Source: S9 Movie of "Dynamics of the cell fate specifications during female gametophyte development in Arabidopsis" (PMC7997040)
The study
The authors film living Arabidopsis thaliana ovules, isolated and cultured in vitro, to follow nuclei, cell formation and cell type-specific markers in the developing female gametophyte (egg cell, central cell, two synergid cells, antipodal cells), and profile gene expression in single cell types.

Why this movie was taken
MYB98 is a transcription factor needed for synergid differentiation. This ovule is from the myb98 mutant; a companion movie (S8) shows the nuclear marker in a wild-type ovule. Magenta is MYB98pro::NLS-mRuby2, a nuclear-targeted red protein; green is MYB98pro::GFP. Both are driven by the MYB98 promoter, used here as a marker of synergid fate, so they report where that promoter is active. Single panel, spinning-disk confocal, one image every 10 min; printed clock in hr:min from the start of observation, 00:00 to 29:30. Scale bar 20 µm. The caption does not state the ovule's orientation.

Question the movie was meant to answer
Without MYB98, how do the nuclei, the shape and interior of the synergid cells, and MYB98 promoter activity behave over time?

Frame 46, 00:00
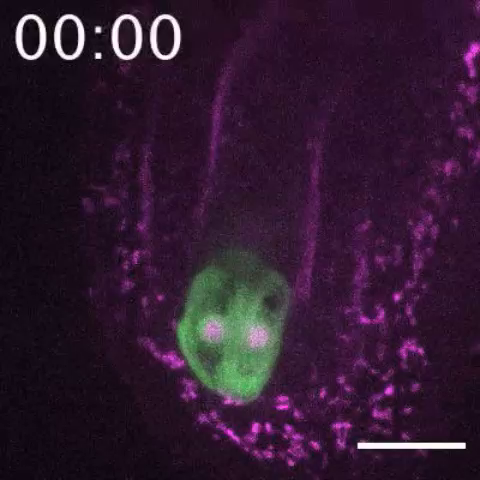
The female gametophyte lies inside the ovule's integuments. In Arabidopsis, it normally passes through an eight-nucleate stage and cellularizes into an egg cell, a central cell, antipodals and two synergids. The synergids sit at the micropylar end, where pollen tubes enter. They secrete LURE attractant peptides and build the filiform apparatus, an elaborate wall ingrowth; from other work, both depend on MYB98. This ovule lacks functional MYB98, so the movie asks which synergid features persist without it, and whether the cells hold their shape, interior and promoter activity.

At the start, the gametophyte has already switched on the MYB98 promoter: GFP fills a compact domain about 20 by 28 µm, and NLS-mRuby2 marks two nuclei lying side by side within it. Promoter activation therefore does not require MYB98 protein. The two nuclei fit a synergid pair, although no boundary between the cells is clear. The tapered end is probably micropylar, as the embryo sac seems to extend the opposite way between the faint lines. GFP-free pockets, likely vacuoles, lie on both sides of the nuclear level, whereas mature wild-type synergids usually keep their large vacuole on the chalazal side. Speckles in the surrounding integuments are probably plastid autofluorescence, not promoter activity.

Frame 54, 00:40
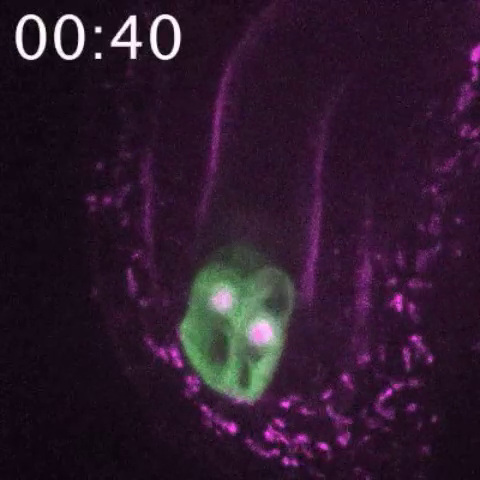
The two cells of the presumed synergid pair are remodelling their interiors, and their nuclei no longer keep level. One nucleus travels about 6 µm toward the presumed chalazal side over 40 minutes, fastest near the end, while its partner shifts only about 1 µm. GFP-free vacuoles become more distinct on the micropylar side of both nuclei. Below the migrating nucleus, separate pockets give way to one larger pocket, perhaps by fusion, though a single plane could also be catching a different part of a connected vacuole. Vacuole expansion may be displacing this nucleus; cytoskeletal transport could do so too. Either way, the cell is moving away from the usual synergid polarity, with the nucleus micropylar and the vacuole chalazal.

A GFP-filled strand between the lower vacuoles and a new notch at the chalazal edge now better support two adjoining cells. Both keep their reporters, but the nuclei brighten at different times, one abruptly, so focus probably contributes and rising promoter activity cannot be inferred.

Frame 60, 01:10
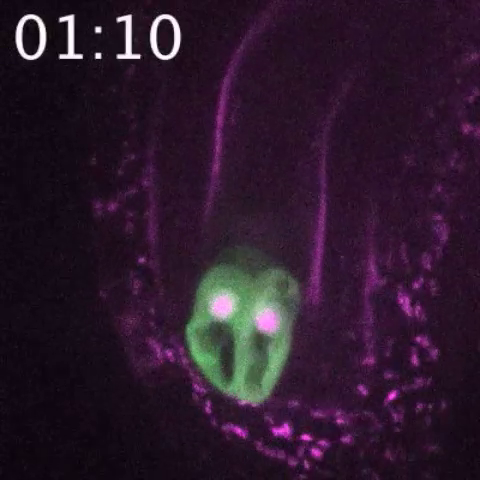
The two presumed synergids reverse roles: the first cell's nucleus falls back from its climb while the second cell's nucleus rises after a dip. The first nucleus drops about 3 µm toward the micropyle by 01:00, undoing more than half of its earlier migration, then regains 2 µm. Its partner sinks 2 µm by 00:50, then climbs about 4 µm by 01:10. The gap in level therefore halves, mostly between 00:50 and 01:00, because both nuclei move toward each other. Opposite motion inside a stable outline points to transport within each cell.

The second cell's micropylar vacuole enlarges over the same period and by 01:10 reaches up to just beneath its nucleus. Its chalazal vacuole is conspicuous at 00:50, then shrinks to faint remnants. Vacuolar volume is probably shifting past the nucleus through connected lobes, with the growing lobe or cytoskeletal pulling carrying it along. Focus could contribute, since this nucleus dims at 00:50 and recovers.

Both cells now have a nucleus chalazal to a long vacuole, the reverse of mature wild-type polarity, although young wild-type cells might pass through this too. A cytoplasmic band separates the two vacuoles, strengthening the two-cell reading. Both nuclei retain NLS-mRuby2 and GFP persists, so the promoter reporters have not been lost.

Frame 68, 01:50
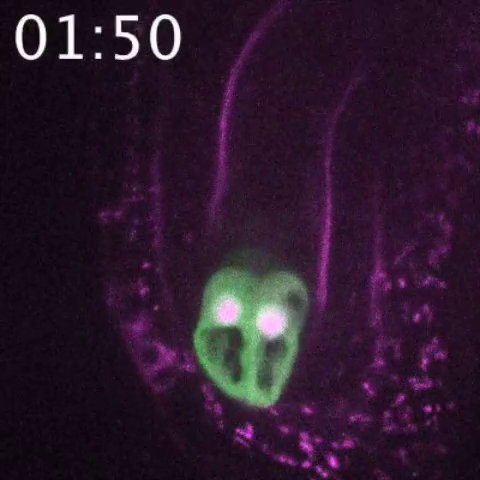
The pair has settled into its reversed polarity: both nuclei stay just chalazal to a large vacuole, with nearly the same small difference in level and almost no movement relative to the micropylar tip. The migration has therefore paused while the vacuoles keep remodelling. Their pockets clear into broad single lumens by 01:20 to 01:30, then show GFP-containing partitions by 01:50, probably transvacuolar strands or cytoplasm folding through the optical plane. The vacuoles may thus be reshaping without gaining volume.

In the cell with the lower nucleus, a chalazal vacuole reappears at 01:40 to 01:50, so its earlier fading may have reflected focus rather than loss of volume.

A continuous cytoplasmic band now runs from the chalazal notch to the tip, strongly supporting two adjoining cells. Nucleus-over-vacuole order resembles an egg cell, but layout alone cannot show a fate change, and MYB98 promoter reporters persist in both cells. One nucleus looks brighter from 01:30; accumulating NLS-mRuby2 or better focus could explain it.

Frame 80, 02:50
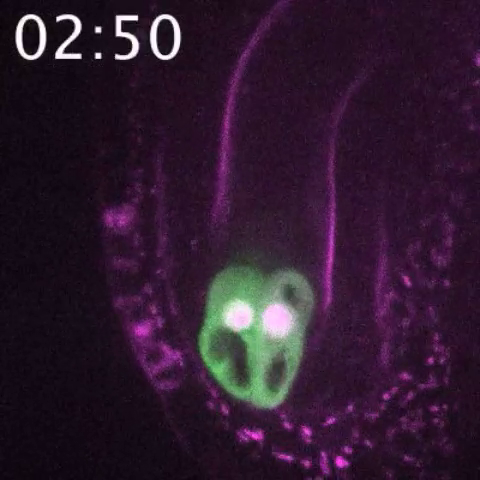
The second cell of the presumed synergid pair keeps its nucleus mobile, so the pause in migration noted earlier was brief. Between 02:00 and 02:20 this nucleus moves just over 2 µm chalazally while its neighbour sinks by almost as much, inverting their levels; by 02:50 they are nearly level. The cell outlines barely tilt, so whole-ovule rotation is unlikely to explain it, though focus could contribute.

The chalazal vacuole fades as the nucleus advances and reappears after it retreats, suggesting that the two share limited space. The micropylar vacuole, however, does not expand behind the advancing nucleus: cytoplasm separates them at 02:20. That weakens the pushing explanation and makes cytoskeletal pulling, probably along actin, more plausible. The partner cell's vacuole changes shape but keeps its broad lumen.

Both nuclei remain chalazal to a vacuole and both reporters persist. In the chalazal lobe the second cell has a GFP-to-mRuby2 balance about a third lower than its neighbour's, with a sharp contrast at the notch, supporting separate cells without free protein mixing, although glare from its bright nucleus may add to the difference.

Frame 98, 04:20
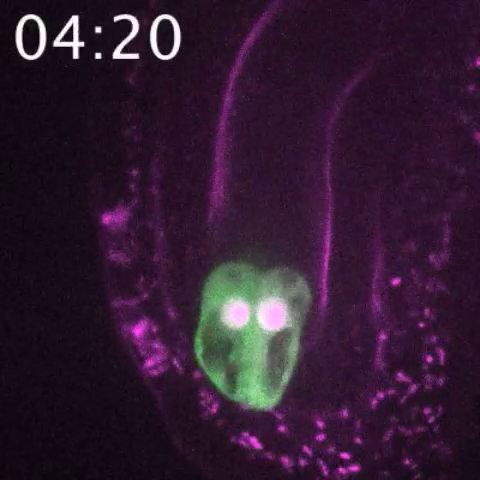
The pair is shuffling its nuclei independently rather than progressing toward mature synergid polarity. The second cell's nucleus sinks about 3 µm micropylarly by 03:00, then climbs back 5 to 6 µm by 03:50, mostly after 03:30. Its partner drops about 2 µm between 03:20 and 03:50 and recovers by 04:00, when the two are level. The second nucleus then dips another 2 µm at 04:10 while its partner holds still, and nearly recovers by 04:20. These opposing or one-sided moves within stable cell outlines argue against whole-ovule drift and for motion inside each cell.

In the second cell, the chalazal vacuole swells when the nucleus sinks and fades as it climbs, while the micropylar vacuole lengthens. This reciprocal change makes volume exchange a possible contributor again; actin-based pulling could still drive both, and one plane cannot settle it.

The first cell's vacuole gains a strand at 03:20, clears, then looks mottled by 04:20, suggesting ongoing cytoplasmic remodelling. Both reporters and the unequal GFP-to-mRuby2 balance persist, so promoter activity shows no obvious loss and the cells remain separate.

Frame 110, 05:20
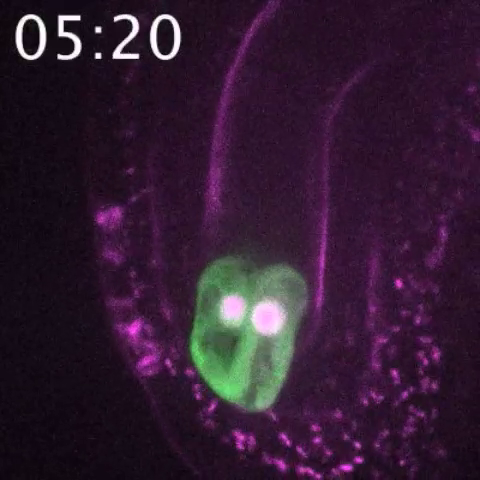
The two presumed synergids keep moving their nuclei and reshaping their vacuoles without settling into mature polarity. From nearly level at 04:20, the first cell's nucleus moves chalazally and the second's micropylarly, separating by almost 4 µm at 04:40. They draw within about 1 µm at 04:50, jump to about 5 µm apart by 05:00, stay there at 05:10, then draw back to about 2 µm by 05:20. Opposite motion inside a stable outline again favours transport within each cell, probably actin-based.

The first cell's vacuole changes most: it is broad at 04:30, stretches along the outer flank past the nucleus by 04:50, is divided by a thick GFP-filled strand at 05:10, and shows a wide lumen at 05:20. This fits connected lobes crossed by moving cytoplasm, though one plane cannot prove continuity.

In the second cell, the chalazal vacuole is clear at 04:30 and 05:00, when the nucleus is low, but absent at 04:40 and faint at 05:10 at similar levels. Vacuolar volume therefore does not simply trade places with the nucleus, at least in this plane. Both reporters persist; the second nucleus's larger, brighter look may reflect focus.

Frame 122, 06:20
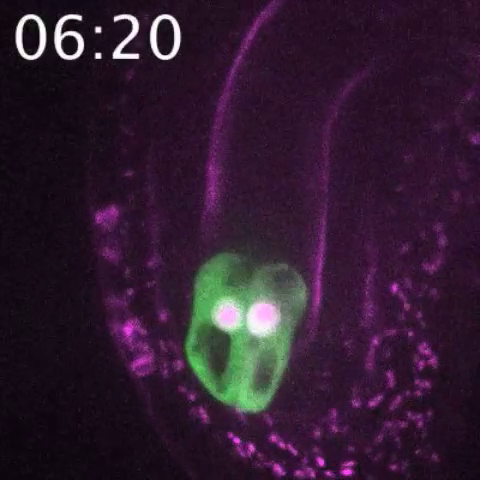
The pair still has not adopted mature synergid polarity; both nuclei make fast, reversible excursions. Between 05:20 and 05:30 both move chalazally, the second by about 4 µm and the first by 2 µm, then both drop by 05:40, the second by about 5 µm. By 06:00 both rise again, the first by 3 µm and the second by 2 µm. Such shared moves could come from a shift in focal plane, yet the micropylar tip barely moves and the two nuclei cover different distances. From 06:00 they also separate in behaviour: the first falls back 2 µm while its partner holds still. By 06:20 they sit level again.

The second cell's micropylar vacuole almost leaves the plane at 05:40, when its nucleus is low. At 05:50, with both nuclei low, both cells show clear chalazal vacuoles, which again fits some reciprocal volume exchange. The first cell's micropylar lumen, indistinct at 05:50, is broad again from 06:00. Actin-driven cytoplasm probably moves nuclei and vacuolar lobes together, though this single plane cannot prove it. MYB98 promoter reporters persist in both cells.

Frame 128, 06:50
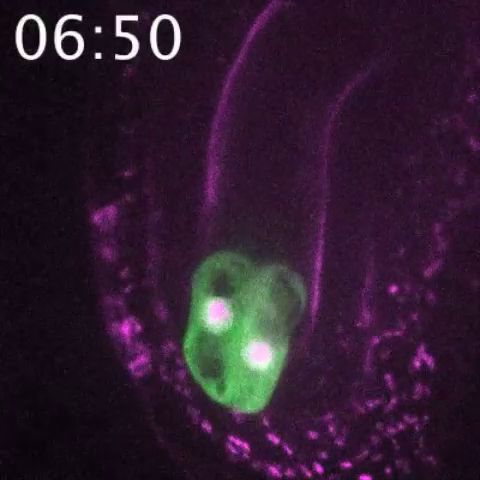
The second cell of the presumed synergid pair moves its nucleus well into its micropylar half, a sustained run of 7 to 8 µm. The descent starts slowly by 06:30, then covers about 3 µm in each of the next two intervals. Its partner dips by less than 1 µm, recovers and drifts toward the outer flank, so by 06:50 the nuclei differ in level by about 8 µm, the widest gap so far. Stable cell outlines again favour transport inside the cell, probably along actin.

As this nucleus sinks, the micropylar vacuole turns hazy at 06:30, is a narrow slot at 06:40 and is gone from the plane by 06:50, leaving dense cytoplasm at the tip. The chalazal vacuole stands out at 06:30 but fades at 06:40, so volume exchange does not simply track the nucleus. The layout now approaches mature synergid polarity, though a similar one at 05:40 proved brief.

In the first cell, GFP-filled cytoplasm cuts into the micropylar lumen at 06:40, leaving a smaller, lobed vacuole, and a chalazal pocket sharpens. Both nuclei retain NLS-mRuby2.

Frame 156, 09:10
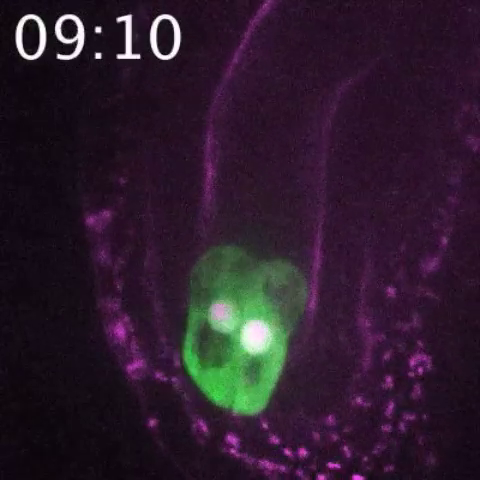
The second cell of the presumed synergid pair loses its near-mature layout at once. Its nucleus climbs about 6.5 µm chalazally in the single interval to 07:00 and draws level with its partner by 07:30, so the sustained descent to 06:50 was another reversible excursion. It then keeps travelling: down about 5 µm by 08:10, back up by 08:50 to its 07:30 level, and down nearly 4 µm again by 09:10. Its partner meanwhile rises about 3 µm by 07:20, sinks more than 5 µm by 08:20 and rebounds about 3 µm by 08:40. Probably each cell's actin-based transport runs independently.

A micropylar vacuole returns to the second cell by 07:10 but remains a small or narrow lumen. The first cell's large micropylar vacuole breaks into faint pockets at 08:00 and fades again at 08:30, then re-forms just beneath its nucleus.

By 09:10 GFP-rich cytoplasm is concentrated toward the micropyle and both chalazal lobes are dimmer. This could be an early polarity shift, though the hazy lobes may simply lie partly out of focus. A thin GFP-poor line now divides the tip, probably the boundary between the cells. Both reporters persist; the first nucleus's dimmer NLS-mRuby2 may reflect focus.

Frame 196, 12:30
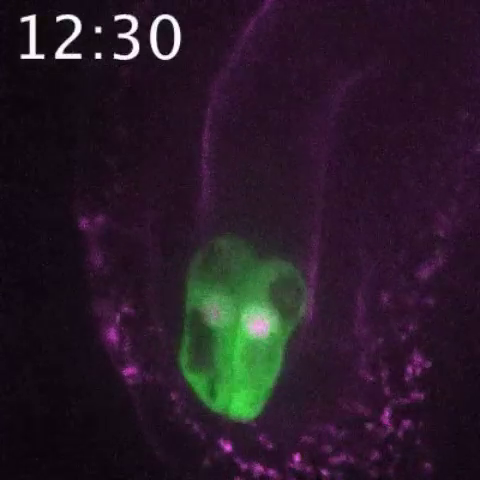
The two presumed synergids now diverge in layout, with the second cell approaching mature synergid polarity. Its micropylar vacuole shrinks to small pockets by 10:50, and from about 11:00 only brief small pockets near the tip, as at 11:30, interrupt GFP-rich cytoplasm there. A broad chalazal vacuole is clear at 09:40 to 10:10, hazy around 11:00, and clear again from 11:30. This lasts longer than the 06:50 version, so MYB98 may not be strictly required for this polarity. The first cell instead still has vacuole on both sides of its nucleus, and from 10:50 its micropylar lumen elongates along the outer flank.

Both nuclei stay mobile. The second climbs about 3 µm by 09:40, hovers, then sinks about 5 µm between 11:10 and 11:30. Its partner moves the other way, reaching a chalazal peak at 11:30 that leaves them about 7 µm apart in level, then drops 4 µm in the next interval. Transport therefore remains independent.

In both nuclei NLS-mRuby2 looks concentrated in a core within a GFP-rich halo, perhaps the nucleolus. The first nucleus loses nearly half its NLS-mRuby2 signal while integument autofluorescence loses about a quarter and the second nucleus much less. Focus or bleaching could contribute, and reduced promoter activity in one cell cannot be excluded. GFP persists in both cells.

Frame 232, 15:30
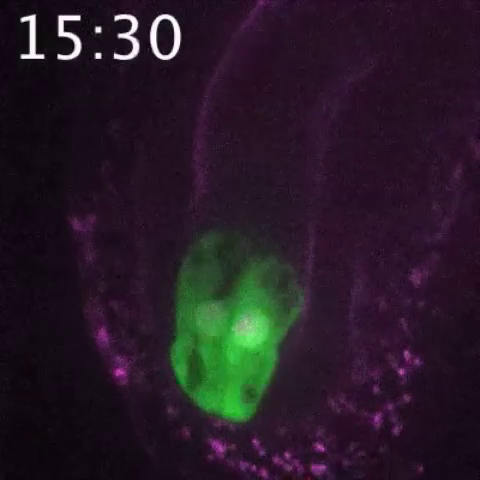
Both presumed synergids now approach mature polarity, with GFP-rich cytoplasm toward the micropyle and vacuole on the chalazal side, so the divergence seen at 12:30 was temporary. The first cell changes most, and by stages: its large micropylar lumen hazes at 13:00 and is largely filled in by 13:30, returns as a clear pocket at 13:40 to 13:50, then shrinks again, with a narrow pocket along the outer flank at 15:00 and 15:30. A chalazal vacuole clears beside the cell boundary. Volume has probably moved past the nucleus between connected lobes. The second cell keeps its chalazal lobe, but small micropylar pockets come and go from 12:50, so neither layout is complete.

The nuclei stay near mid-cell on average yet remain mobile. The first rises almost 4 µm between 13:30 and 13:40 and sinks about 5 µm by 14:00, while its partner shifts by little more than 1 µm. The vacuolar change shows no matching lasting nuclear displacement.

NLS-mRuby2 dims in both nuclei, and its core fades against the GFP-rich halo, probably nucleoplasm holding free GFP. Because both reporters share the promoter and GFP stays strong, bleaching is likelier than promoter loss, although stable GFP could outlast transcription.

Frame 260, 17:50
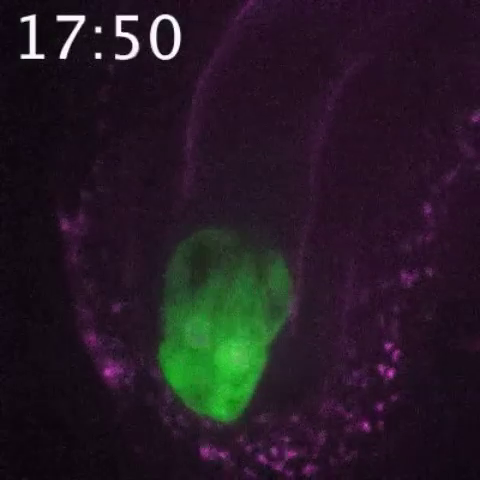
Both presumed synergids consolidate the near-mature polarity seen at 15:30. The first cell's micropylar pocket breaks up by 15:50, reopens small at 16:20 to 16:30 and 17:30 to 17:40, and is largely gone at 17:50. The second cell's tip pocket comes and goes, still distinct at 16:40, then leaves only mottling. Dense GFP-rich cytoplasm now fills both micropylar ends, with dimmer vacuolated lobes on the chalazal side. Wild-type Arabidopsis synergids likewise hold a large chalazal vacuole and small vacuoles scattered through the cytoplasm (PMC11828830). This strengthens the case that MYB98 is not strictly required for this layout, though filiform apparatus and secretion cannot be judged here.

The nuclei still move independently. The first sinks 3 to 4 µm by 16:00, then climbs back about as far by 16:40, while the second sinks about 4 µm between 16:10 and 16:40, reversing their order. After a partial recovery the second ends roughly 4 µm more micropylar than it began, and the first 2 to 3 µm lower. Chalazal lumens keep reshaping, and lengthwise GFP streaks at 17:50 may be cytoplasmic strands along actin.

The second nucleus's NLS-mRuby2 core fades markedly after 16:10, while integument autofluorescence holds steady. Bleaching, focus or reduced promoter activity remain possible; persistent GFP does not distinguish them.

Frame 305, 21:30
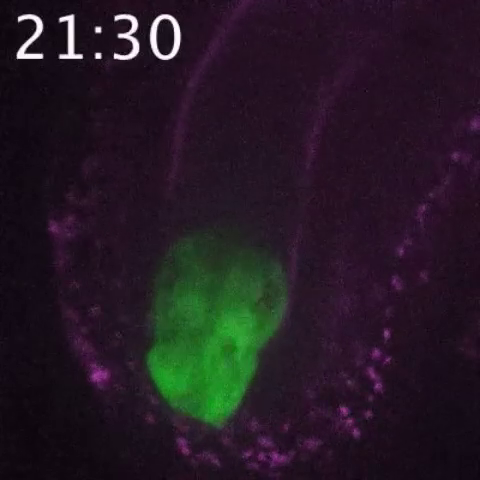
Both presumed synergids keep the near-mature layout, with dense GFP-rich cytoplasm at the micropylar ends and dimmer, vacuolated chalazal lobes. It is maintained through continued remodelling rather than by a fixed interior: small vacuoles open in both tips at 19:00, mostly fade by 19:40, reopen in the first cell at 20:00 to 20:10, and the tips are nearly clear by 21:30. The first cell's chalazal vacuole is broad at 18:20, indistinct at 20:20 and back at 20:30, so its lobes are probably still reshaping or crossing the plane.

The second cell's nucleus, followed mainly by its GFP-rich halo, climbs 6 to 7 µm from 17:50 to 18:50, about 4 µm of it in the last interval, and reaches the cell's outer flank. The halo lies about 4 µm further chalazal at 20:20 than at 20:10 and is lower again by 20:30, another reversible excursion. Mobility thus persists at its earlier scale despite the steadier polarity.

NLS-mRuby2 falls to a trace by 19:00, while integument autofluorescence stays level; in the second cell a faint patch still coincides with the halo until about 20:30, supporting its identity as the nucleus. Bleaching or defocus could explain the loss; falling promoter activity is also possible, since long-lived GFP could hide it. Strong GFP retention argues against gross loss of cell integrity.

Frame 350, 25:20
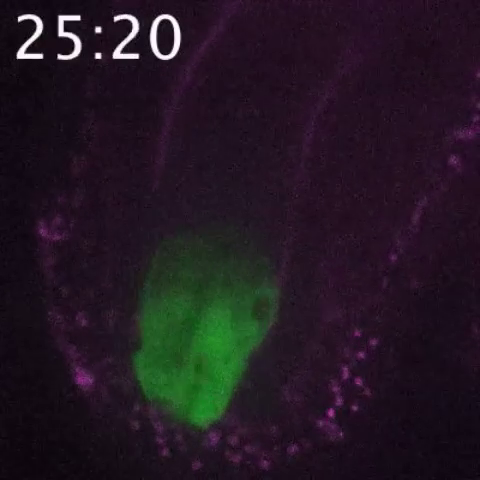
The two presumed synergids keep their polarized layout while their vacuoles and cytoplasm continue to turn over: GFP-rich cytoplasm stays micropylar and the chalazal lobes become dimmer. A chalazal vacuole is clear in one cell at 22:10, in both at 22:20 to 22:30 and in the neighbour alone at 22:50. Both show one at 23:20, neither is distinct at 24:40, and one small pocket returns by 25:20. Connected lobes are probably reshaping and crossing this plane. Small pockets still open near the tip without rebuilding the large micropylar vacuoles.

The brighter cell's nucleus, followed by its probable GFP-rich halo, sinks about 4 µm by 22:40 and returns by 23:30, ending about 3 µm more micropylar than its partner, which shifts less. Excursions therefore continue; afterwards both halos become hard to delimit.

GFP fades by about a fifth in both cells, only slightly more in the dimmer one, and their difference stands out as a sharp contrast along the presumed boundary by 24:00 to 25:20. This supports separate cytoplasms. Bleaching or focus could explain the fading, as could reduced reporter synthesis; distinct NLS-mRuby2 cores do not return. The outline remains intact, with no visible sign of cell collapse.

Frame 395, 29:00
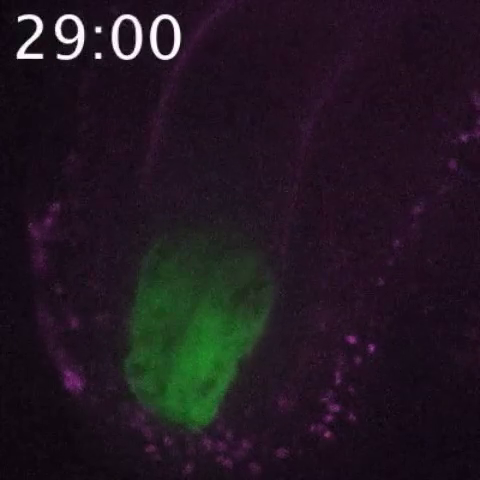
The two presumed synergids hold their polarized layout to nearly the end of the recording, while small-scale remodelling continues inside them. GFP-rich cytoplasm still fills the micropylar ends and the chalazal lobes stay dimmer. The brighter cell's small chalazal pocket is gone by 25:50, returns clearly at 27:30 to 27:40, closes again and leaves dim patches in that region by 29:00. Small vacuoles also open nearer the tip in both cells from about 28:30 to 29:00, without rebuilding the large early lumens.

In the brighter cell, a compact GFP-rich patch at 25:50 and 27:10, probably the nucleus, lies near mid-cell and then blends into the cytoplasm. No long excursion is visible, but the nuclei are too indistinct to show that movement has stopped.

The GFP contrast along the boundary persists to 29:00, further supporting separate cytoplasms. GFP dims slowly, as do many integument speckles, so bleaching or focus could explain much of it; reduced promoter activity remains possible. Both cells keep their outlines and GFP, with no sign of collapse without MYB98.

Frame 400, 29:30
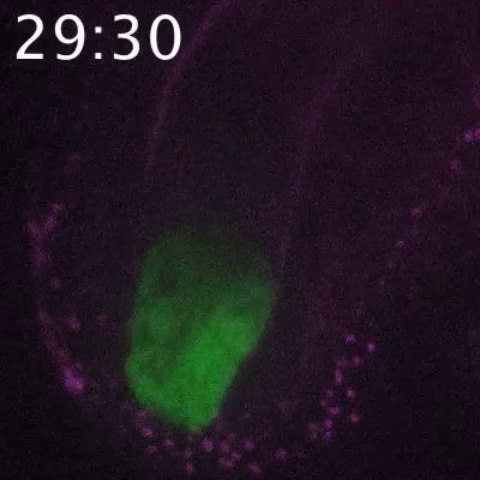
The two presumed synergids end the recording polarized and still remodelling their interiors. The small vacuole near the brighter cell's tip fades by 29:10, while the dimmer cell's tip pockets blur and its micropylar cytoplasm fills in by 29:30. The brighter cell's chalazal flank, dark and pocketed at 29:00, regains GFP-containing cytoplasm, while a dim chalazal pocket appears in its neighbour. Cytoplasm is probably streaming around vacuolar lobes, although a slight focus change could mimic part of this.

A rounded GFP-rich patch emerges mid-cell in the dimmer cell by 29:30 and could be its nucleus, but no NLS-mRuby2 core confirms it.

The GFP contrast along the boundary persists, so the cytoplasms remain separate. Over the movie, this mutant pair kept its outlines and GFP, and eventually reached a synergid-like layout after prolonged nuclear excursions and reversed polarity. MYB98 therefore seems dispensable for starting its promoter and for cell integrity here, but late promoter activity, secretory function and possible egg-like identity remain untested.

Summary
Synergids are the paired cells at the embryo sac's micropylar end that attract and receive pollen tubes. In wild-type Arabidopsis a large vacuole sits at the chalazal end, the nucleus lies between it and the filiform apparatus, and the egg cell shows the opposite order (PMC11828830). This *myb98* pair had already activated the MYB98 promoter at 00:00, with GFP in both cells and NLS-mRuby2 in two nuclei. By 01:10 both nuclei lay chalazal to large micropylar vacuoles, a reversed, egg-like arrangement that was clear at 02:50.

Throughout the period when they could be followed the nuclei made rapid, reversible, mostly independent excursions of up to 7 to 8 µm, probably along actin, while vacuolar lobes reshaped around them. The second cell briefly reached a near-mature layout at 06:50, then lost it within 10 min. Its micropylar vacuole had largely given way to GFP-rich cytoplasm by about 11:00, and the first cell's followed between 13:00 and 17:50, leaving vacuolated lobes chalazally. This layout lasted to 29:30 despite continued remodelling. NLS-mRuby2 fell to a trace by about 19:00, and GFP declined gradually after about 08:00. Neither cell visibly collapsed.

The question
The movie answers this partly. Both nuclei persist and move extensively without MYB98, with excursions still visible at 18:50, 20:20 and 22:40, but become hard to follow later. The cells keep an intact outline, while their interiors change from reversed polarity (02:50) to a synergid-like layout (17:50, 29:30). The MYB98 promoter becomes active without functional MYB98. GFP averaged over each cell rises by roughly 30% over the first four hours while integument autofluorescence stays level, so reporter is probably still accumulating, although focus may contribute. Whether the promoter stays active is unresolved: micropylar GFP falls by about 45% from 08:00 to the end and nuclear NLS-mRuby2 by more than 90%, which could reflect bleaching, defocus or reduced transcription. NLS-mRuby2 also fades in the wild-type companion (S8), so its loss is not specific to *myb98*. In that ovule the nuclei moved less (largest 10 min step along the ovule axis about 2 µm, against 6.5 µm here), and dim reporter filled the micropylar cytoplasm below a chalazal vacuole from the start. The stages may not match and each is one ovule in one plane, so these differences are only suggestive. Filiform apparatus, attractant secretion and egg identity are untested here.

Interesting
1. The pair grows, mainly between about 05:00 and 16:00: its long axis is 28 to 30 µm until 05:00, about 31 µm at 07:00, 35 µm by 15:00 and 37 µm at the end, and its width rises from 21 to 26 µm. Expansion accompanies vacuole relocation and could be part of maturation. Confidence is moderate, because tilt or focus could contribute. Membrane-labelled 3D stacks of mutant and wild type would measure volume.

2. The reversed polarity precedes the synergid-like layout. It could be a normal immature stage, delayed polarization or a transient egg-like tendency. In another *myb98* ovule (S14), one of the two cells outlined by the MYB98 promoter reporter also appears to contain the egg-cell EC1.1 reporter, which makes the last option worth testing. The sequence itself is fairly certain; its meaning is not. Stage-matched wild-type movies with both markers would separate these, and actin disruption would test what moves the nuclei.

3. The two cells differ in GFP-to-mRuby2 balance by 02:50, and the second cell, which has equal or lower GFP early, is the brighter one from about 07:00 onward, by 10 to 20% in the micropylar cytoplasm. Little free GFP probably passes between them, and their promoter activity or fate may diverge. Confidence is high for the contrast, low for divergence. Photoactivating GFP in one cell would test exchange; a destabilized reporter with an egg marker would test fate.

